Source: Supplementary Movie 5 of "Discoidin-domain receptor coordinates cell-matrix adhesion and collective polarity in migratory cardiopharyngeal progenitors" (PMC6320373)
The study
The authors ask how receptor tyrosine kinases and the extracellular matrix affect the migration of cardiopharyngeal progenitors, the trunk ventral cells (TVCs), in embryos of the tunicate Ciona robusta. TVCs move as a leader and a trailer cell between the ventral epidermis and the trunk endoderm.

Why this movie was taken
It is one of a set of live recordings, one control and one for each receptor tested. Here the embryo expresses a truncated dominant-negative form of the epidermal growth factor receptor (Egfr). Red: EfnB>hCD4::mCherry, epidermal cell membranes. Green: Mesp>H2B::GFP, nuclei of the B7.5 lineage, which includes the TVCs and the ATMs. Coloured lines are computed TVC tracks, coded by time (colour bar, lower right), and the whole path is already drawn in the first frame. Single-panel confocal time-lapse, 33 frames. The stated step is 3.4 min (Methods say 3.5 min); the printed clock runs 0 to 32 s and seems to count frames, not real time. Scale bar 20 µm.

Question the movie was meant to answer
How do the TVCs move, and how are the two cells placed relative to each other, when Egfr function is perturbed?

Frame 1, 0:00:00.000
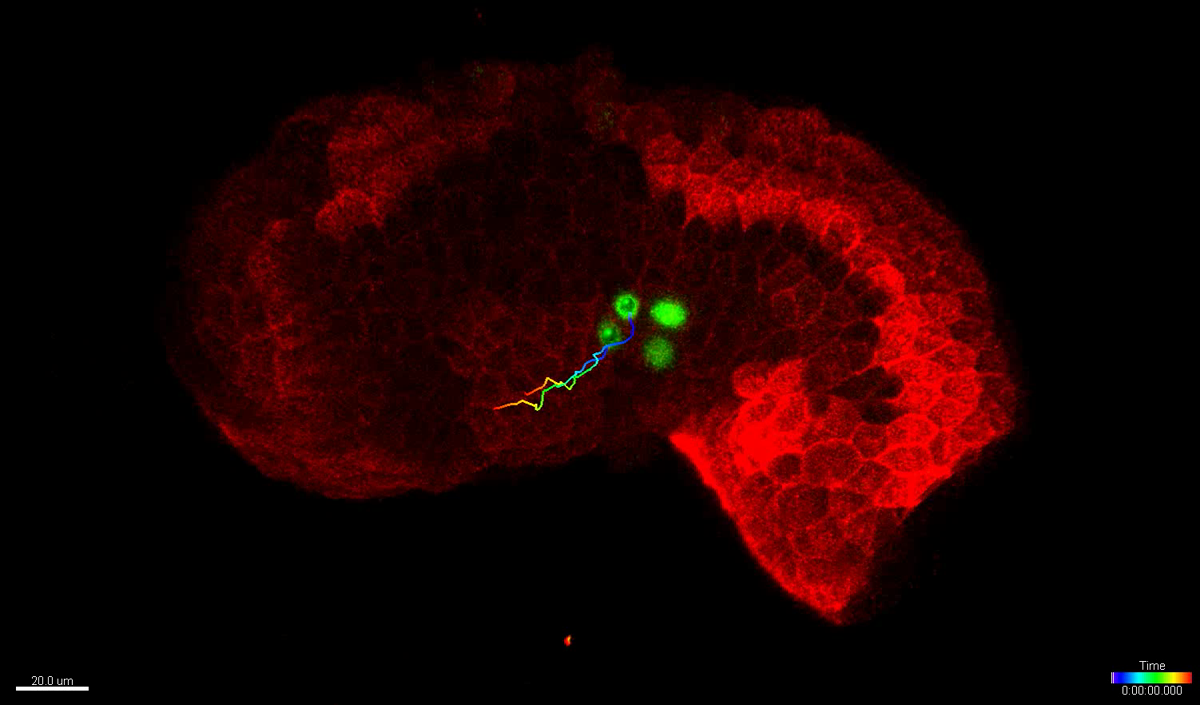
The four B7.5-lineage cells of one side sit at the trunk-tail boundary of this tailbud embryo, with the TVCs at or near the start of their migration. The Mesp-driven H2B::GFP marks two nuclei on the trunk side, which the drawn paths identify as the TVCs, and two just behind them, presumably their sister ATMs.

From other work, FGF/MAPK signalling separates these fates: ATMs stay in the tail as muscle, while TVCs crawl forward as a polarized leader-trailer pair between epidermis and endoderm, later producing heart and pharyngeal muscle. The truncated Egfr probably pairs with native receptor in unproductive complexes, so the experiment asks whether Egfr signalling helps the pair stay directed and aligned.

For now the TVC nuclei lie close together, about 9 µm apart, with the dimmer one slightly ahead. Each has a labelled rim, a dark round zone and one bright spot inside, consistent with interphase; the dark zone is probably the nucleolus and the spot compact chromatin beside it. The precomputed paths lead forward and ventrally, so this embryo's TVCs will evidently travel despite the perturbation; whether they keep their order is still open. EfnB-driven hCD4::mCherry outlines the epidermis, strongly in the tail and faintly over the trunk, partly perhaps through mosaic transgene uptake. It does not show TVC membranes, so protrusions and cell contacts must be inferred from nuclei.

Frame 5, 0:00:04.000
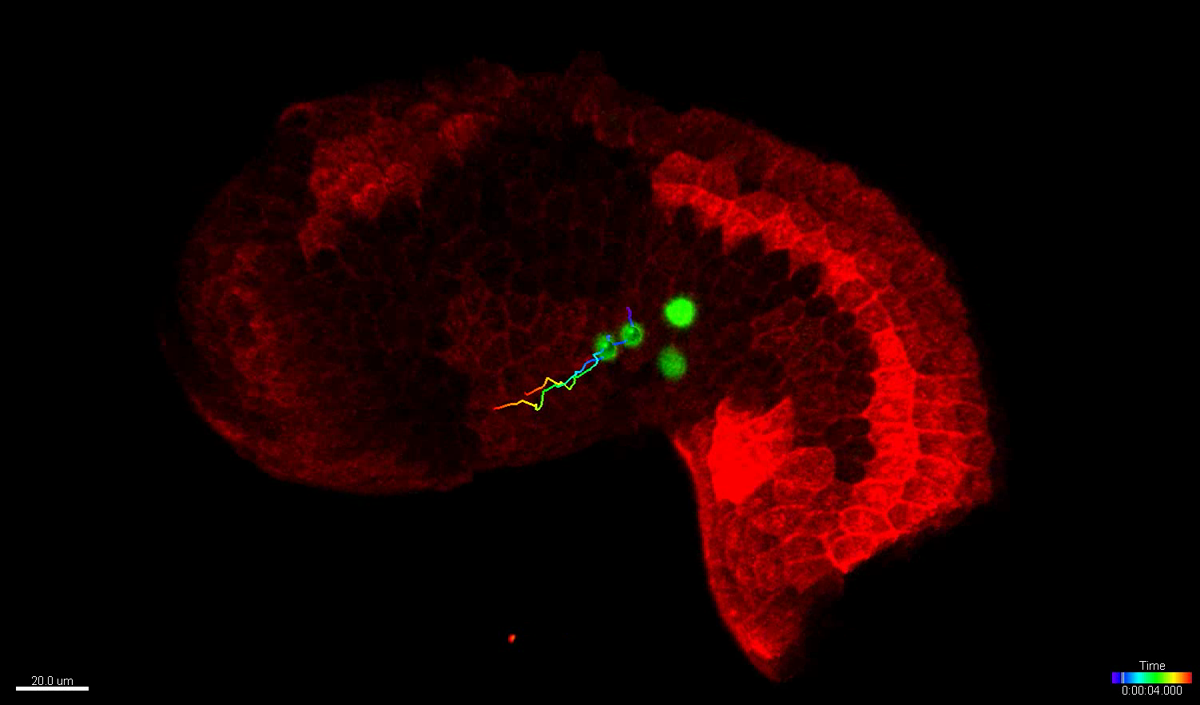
The TVC pair is turning from side by side into single file. The rear TVC does most of the work, moving about 8 µm ventrally in roughly 14 min (four frame steps) and speeding up after a slow start, while the front nucleus holds still and then moves about 4 µm. The line between their nuclei has swung closer to the trunk's long axis and they remain about 8 µm apart, so early leader-trailer alignment is possible despite truncated Egfr.

Both TVCs are separating from the ATMs, with gaps widening by about 3-4 µm. Part of this is the ATMs shifting tailward, so it is not all TVC crawling.

The tail is lengthening and curling ventrally, and its dorsal epidermal cells form neater rows. In ascidians, notochord convergent extension drives tail elongation while epidermal cells intercalate; here, some rolling of the embryo may contribute to the change in view.

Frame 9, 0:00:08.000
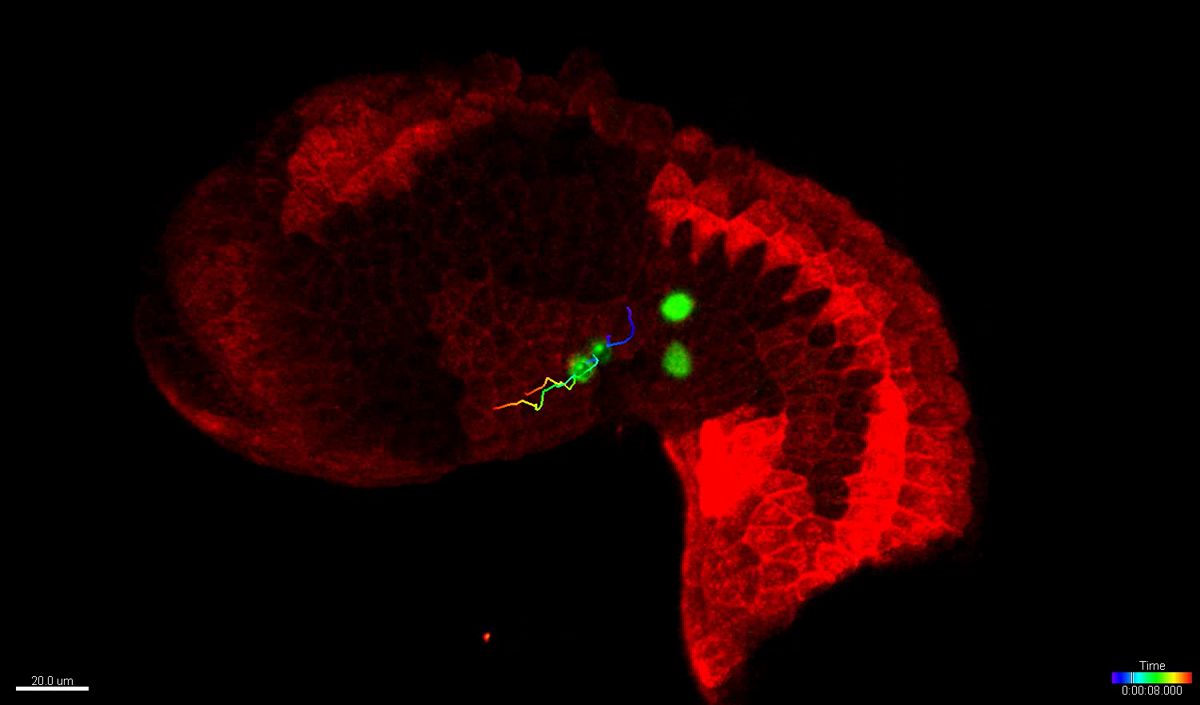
The TVC pair is now migrating together as a file. Over about 14 min both nuclei advance forward and ventrally, the front one by 8-9 µm and the rear one by about 10 µm. Neither stalls for long, and they average roughly 0.6-0.7 µm/min. The rear nucleus ends almost where the front one began, so the trailer follows its leader's path, and the gap between them shrinks only slightly, to about 7 µm. This close coupling suggests the cells stay in contact, although without a TVC membrane marker that is a guess. So far, truncated Egfr has not abolished directed movement or leader-trailer order; incomplete receptor inhibition is one possible reason.

The ATM nuclei barely move, so the roughly 10 µm widening between the rear TVC and the dorsal ATM now comes mostly from TVC advance. The trunk epidermis also shifts forward by a few micrometres, so tissue movement probably contributes to the TVCs' displacement but does not account for all of it.

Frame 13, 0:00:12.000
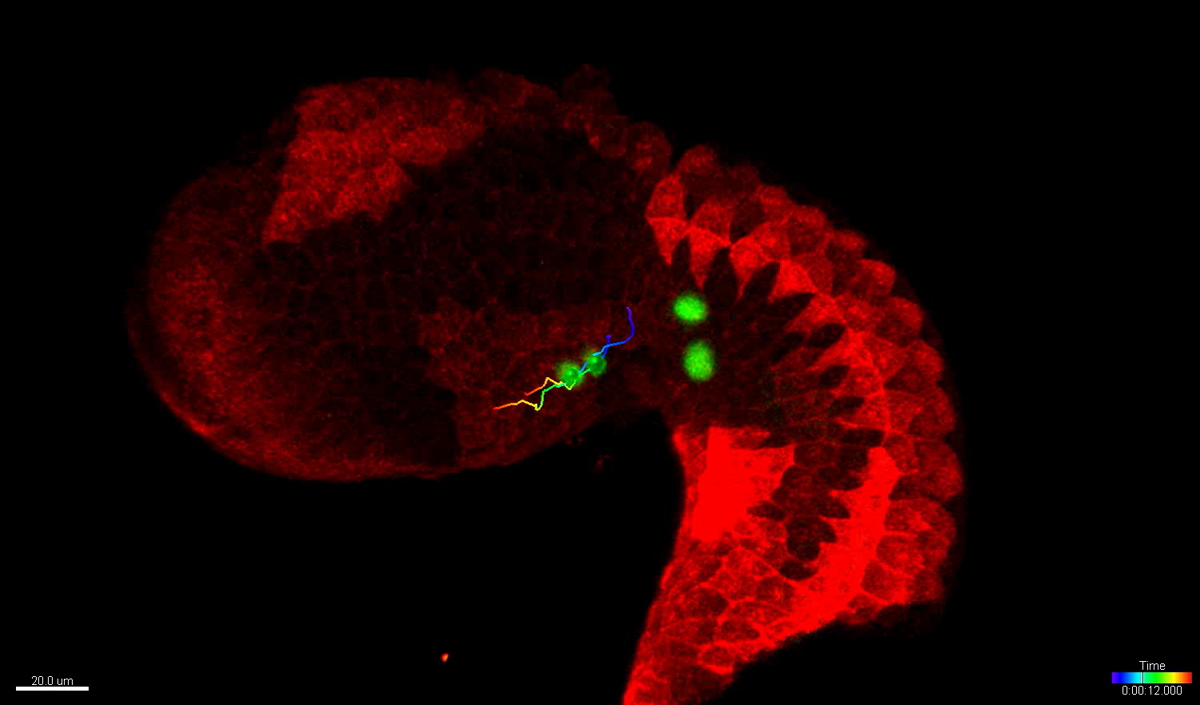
The TVC pair nearly stalls against its surroundings but holds its file. Each nucleus shifts only about 4 µm in roughly 14 min, half the previous rate or less, the leader forward and ventrally, the trailer mainly ventrally. The overlying trunk epidermis moves 1-2 µm forward and about 3 µm ventrally over the same time, so most of this small shift, above all its ventral part, is probably the trunk carrying the cells. The trailer still swings in behind its leader, bringing the line between their nuclei from about 45° to below 30° to the trunk's long axis, with the two 7-8 µm apart. One slow interval could be ordinary stop-and-go crawling as easily as weakened Egfr input; only comparison with controls could tell.

The gap to the ATMs widens by about 6 µm, now largely because the ATMs move tailward by 4-6 µm, probably carried by the elongating tail. Tail epidermal cells with and without the mosaic label increasingly interdigitate, consistent with intercalation as the tail lengthens, although embryo rolling may exaggerate the change.

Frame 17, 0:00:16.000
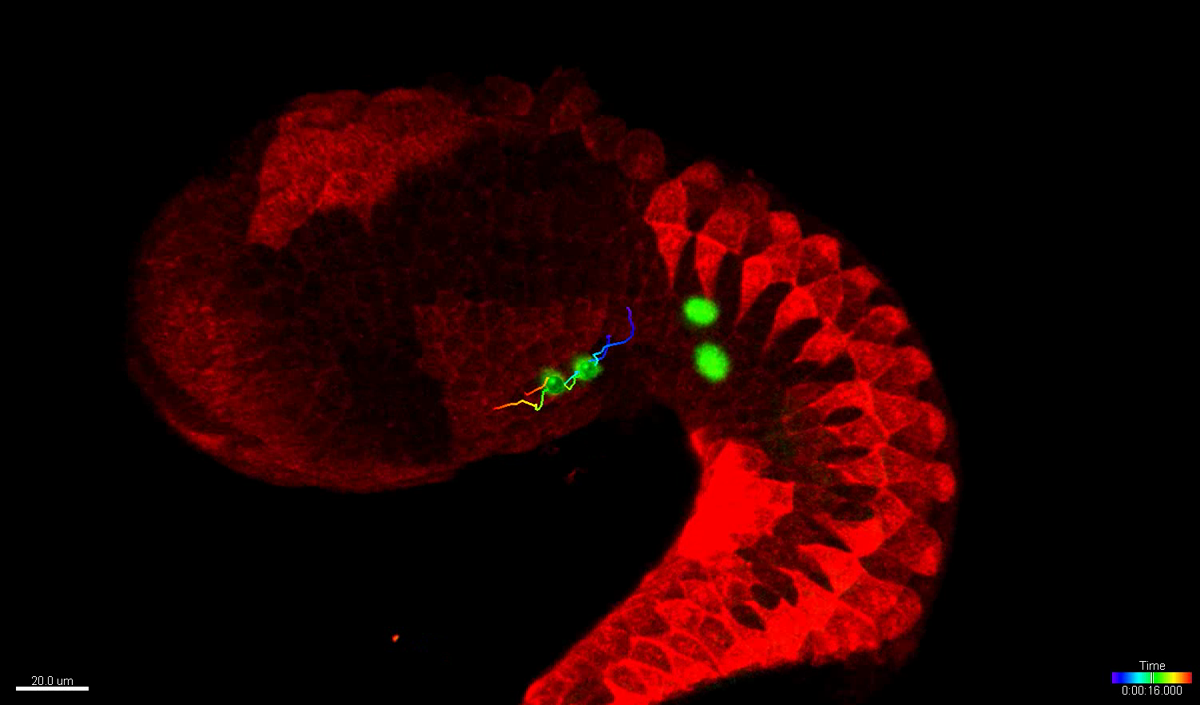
The TVC pair is stretching out as the leader pulls ahead. Over about 14 min the leader advances roughly 5 µm forward and ventrally, mostly in the first two steps, while the trailer covers about 3 µm. Their nuclei end nearly 10 µm apart instead of 7-8 µm, at an almost unchanged angle, so the file is kept but is more loosely spaced. The trunk epidermis over the pair moves less than about 1 µm forward and some 2 µm dorsally, opposite to the TVCs' ventral course, so both cells gain ground on it, the trailer about 4 µm and the leader more; crawling has resumed after the preceding near-stall. The leader may be extending first, with the trailer due to catch up, as in alternating crawling; weaker coupling under truncated Egfr would look the same so far. Nuclei shifting within the cells could also contribute.

The ATMs drift another 3-4 µm tailward, probably with the elongating tail. The tail curls further under the trunk, and its strongly labelled lateral epidermis breaks up into wedges alternating with unlabelled cells, strengthening the case for intercalation, though rolling still contributes to the view.

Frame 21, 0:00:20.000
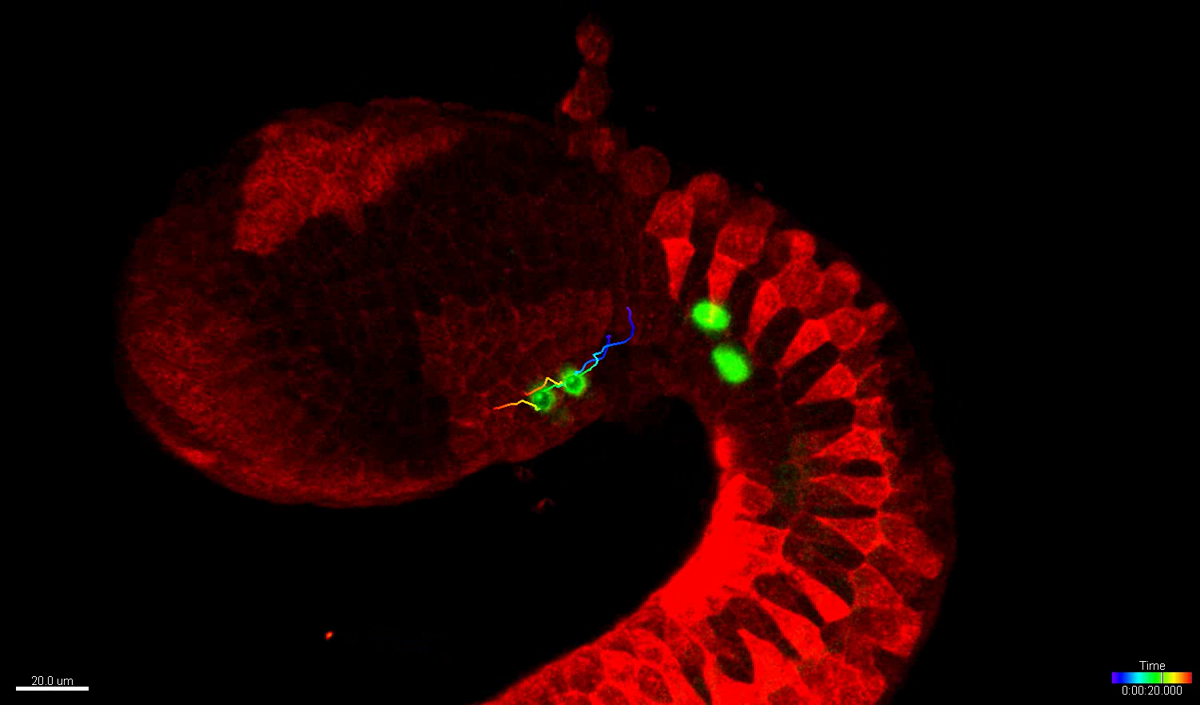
The TVC pair crawls on in file, each cell covering about 5 µm forward and ventrally in roughly 14 min. The trailer gains slightly in the first step, closing the gap from nearly 10 to about 9 µm, and the leader's later, mainly ventral advance reopens it a little. These changes are only about 1 µm, so they hint at alternating moves without proving them, but they do argue against progressive loss of coupling under truncated Egfr. Both nuclei keep their interphase rim, with no sign of division.

The epidermis beside the pair slides about 1 µm backward and hardly moves ventrally, although the front of the trunk dips by a few micrometres, so most of the TVCs' advance looks active. A faint, deeper H2B::GFP nucleus appears just ventral to the pair in the last two steps, probably a TVC from the opposite side nearing the ventral midline or rolling into view.

The ATMs move another 3-5 µm tailward. Lateral tail epidermal cells now form slender labelled and unlabelled wedges, consistent with further intercalation, though rolling alters the view. Rounded, labelled cells on the dorsal trunk abruptly swing outward as a chain; they are probably loosely attached or shed epidermal cells.

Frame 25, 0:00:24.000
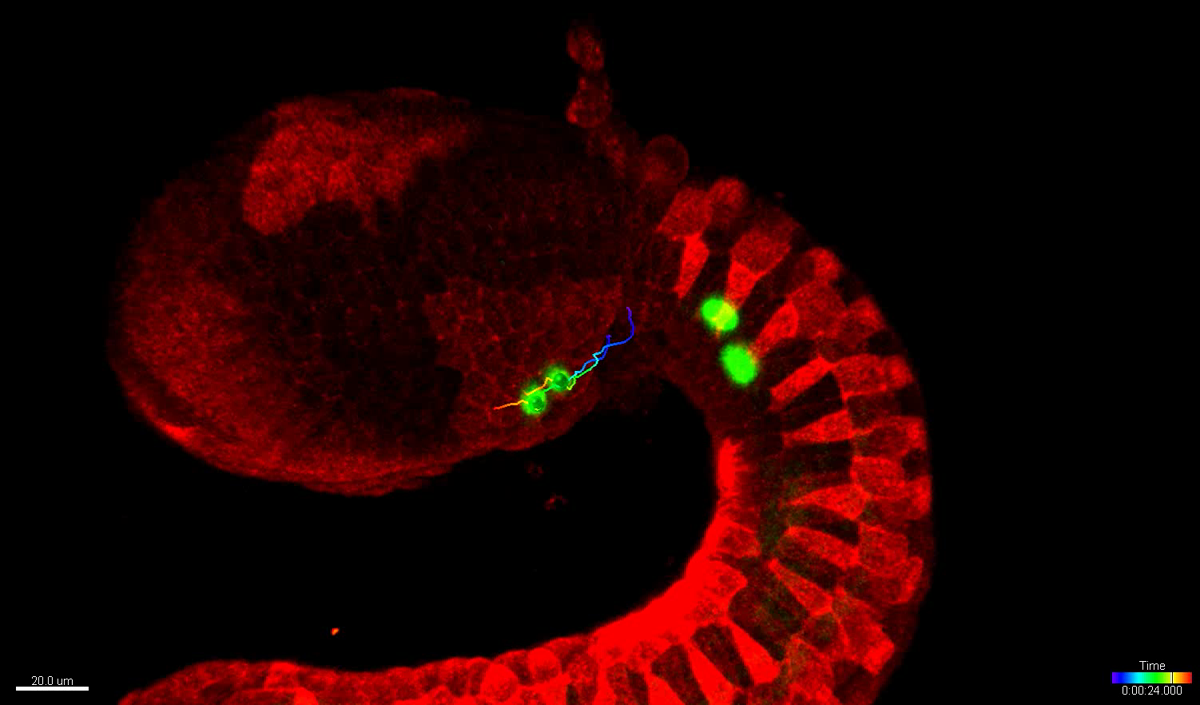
The trailer closes up on its leader again, so the TVC pair keeps advancing, though less neatly in line. The gap first widens to more than 10 µm as the leader moves, then shrinks to about 9 µm. Over about 14 min the trailer advances roughly 4 µm, mostly in the last two steps, while the leader gains only 2-3 µm, nearly all early. The line between their nuclei tilts to about 40° from nearer 26° to the trunk's long axis, oblique to their mainly forward movement. The trailer has probably edged dorsally beside its leader's path. Weakened alignment under truncated Egfr could produce this, but so could trunk rotation or nuclear shifts, and the order is unchanged.

The overlying epidermis slides about 2 µm backward while the TVCs go forward, which is stronger evidence than before for active crawling. It also rises about 4 µm dorsally, nearly all in the last two steps. The TVCs' initial ventral dip is therefore their own, while their partial return is probably the trunk carrying them back.

The leader's H2B::GFP signal rises by about 40% while the trailer's does not, perhaps because it lies shallower or is accumulating reporter.

The ATMs move 2-3 µm tailward. The tail bends sharply under the trunk, bringing its distal part into view, probably through continued elongation and bending.

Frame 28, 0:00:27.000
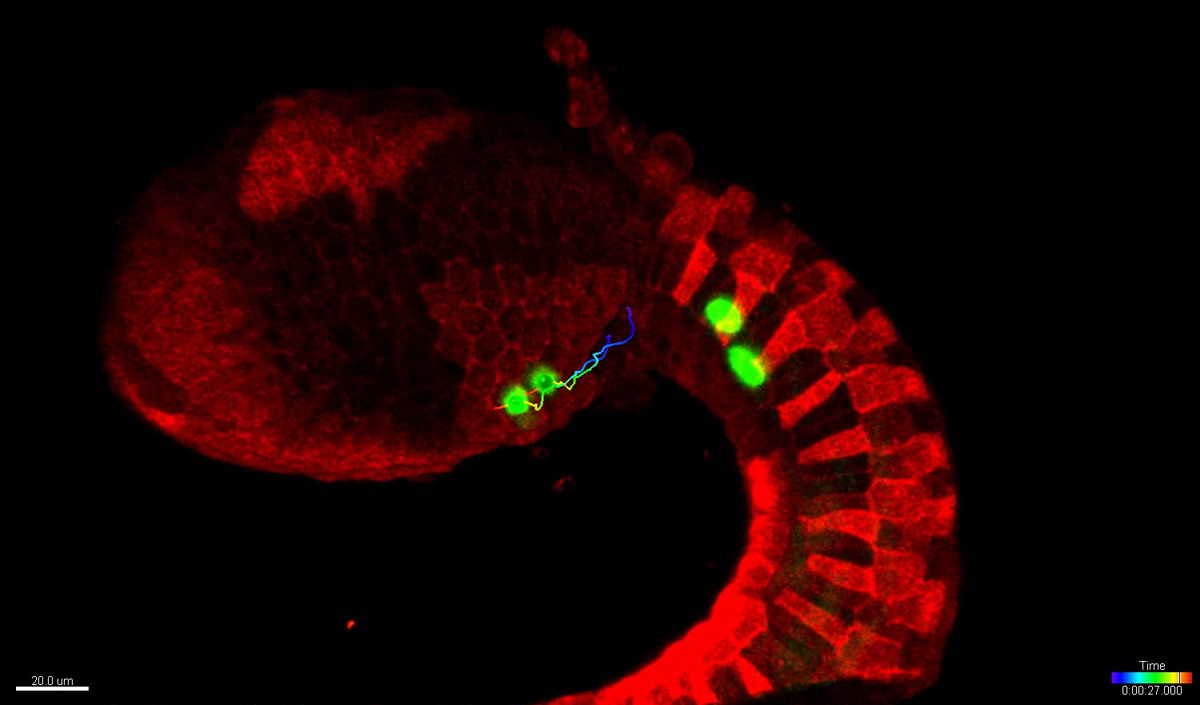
The TVC pair pauses and then makes a joint forward surge, keeping its order and its oblique arrangement. After almost no movement in the first step, both nuclei advance together by 3-4 µm in the second; in the third the leader adds about 2 µm and the trailer about 1 µm. Over roughly 10 min the leader gains nearly 5 µm and the trailer about 4 µm. They stay about 9 µm apart, and the line between them remains near 40° to the trunk's long axis, so the tilt has not clearly recovered and a mild effect of truncated Egfr on alignment stays possible. Moving in the same step suggests mechanical coupling, or a shared push from the trunk.

The trunk epidermis over the pair rises about 3 µm dorsally but does not shift forward overall, even though the front of the trunk advances about 2 µm. Most of the TVCs' forward advance is therefore probably crawling, and because they do not rise with the epidermis they also gain ventral ground on it.

The ATMs move just 1-2 µm tailward. The tail opens its curl, carrying its distal part out of view, probably as elongation continues and bending relaxes.

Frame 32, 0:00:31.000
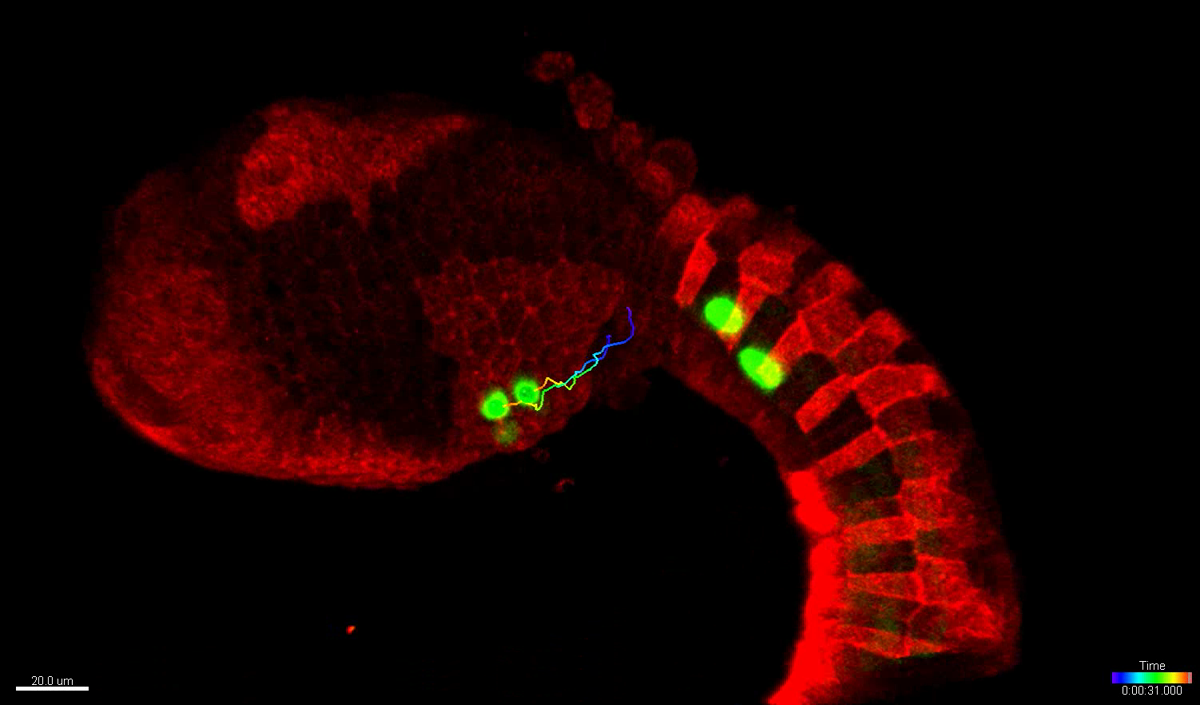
The TVC pair is now advancing together and swinging back into a straighter file. Over about 14 min each nucleus covers nearly 6 µm. The leader moves at an even pace and the trailer slightly faster toward the end. They remain 9-10 µm apart, and the line between them falls from about 40° to near 20° to the trunk's long axis, so alignment is recovering despite truncated Egfr.

The epidermis over the pair moves only about 1 µm forward, with no more than about 1 µm of dorsal or ventral shift, so most of the TVCs' forward advance looks like active crawling. The front of the trunk reaches forward by about 4 µm, so the trunk is probably lengthening or rolling ahead of the cells.

A dimmer H2B::GFP nucleus ventral to the pair has become clearer and moves forward with it, and a still fainter one shows just ventral to the trailer for several steps. They are probably the two TVCs of the opposite side, seen at depth near the ventral midline.

The tail swings open by more than 10 µm distally. The tailward ATM moves about 4 µm while the other stays put, so the ATMs spread apart, probably as the tail straightens and elongates.

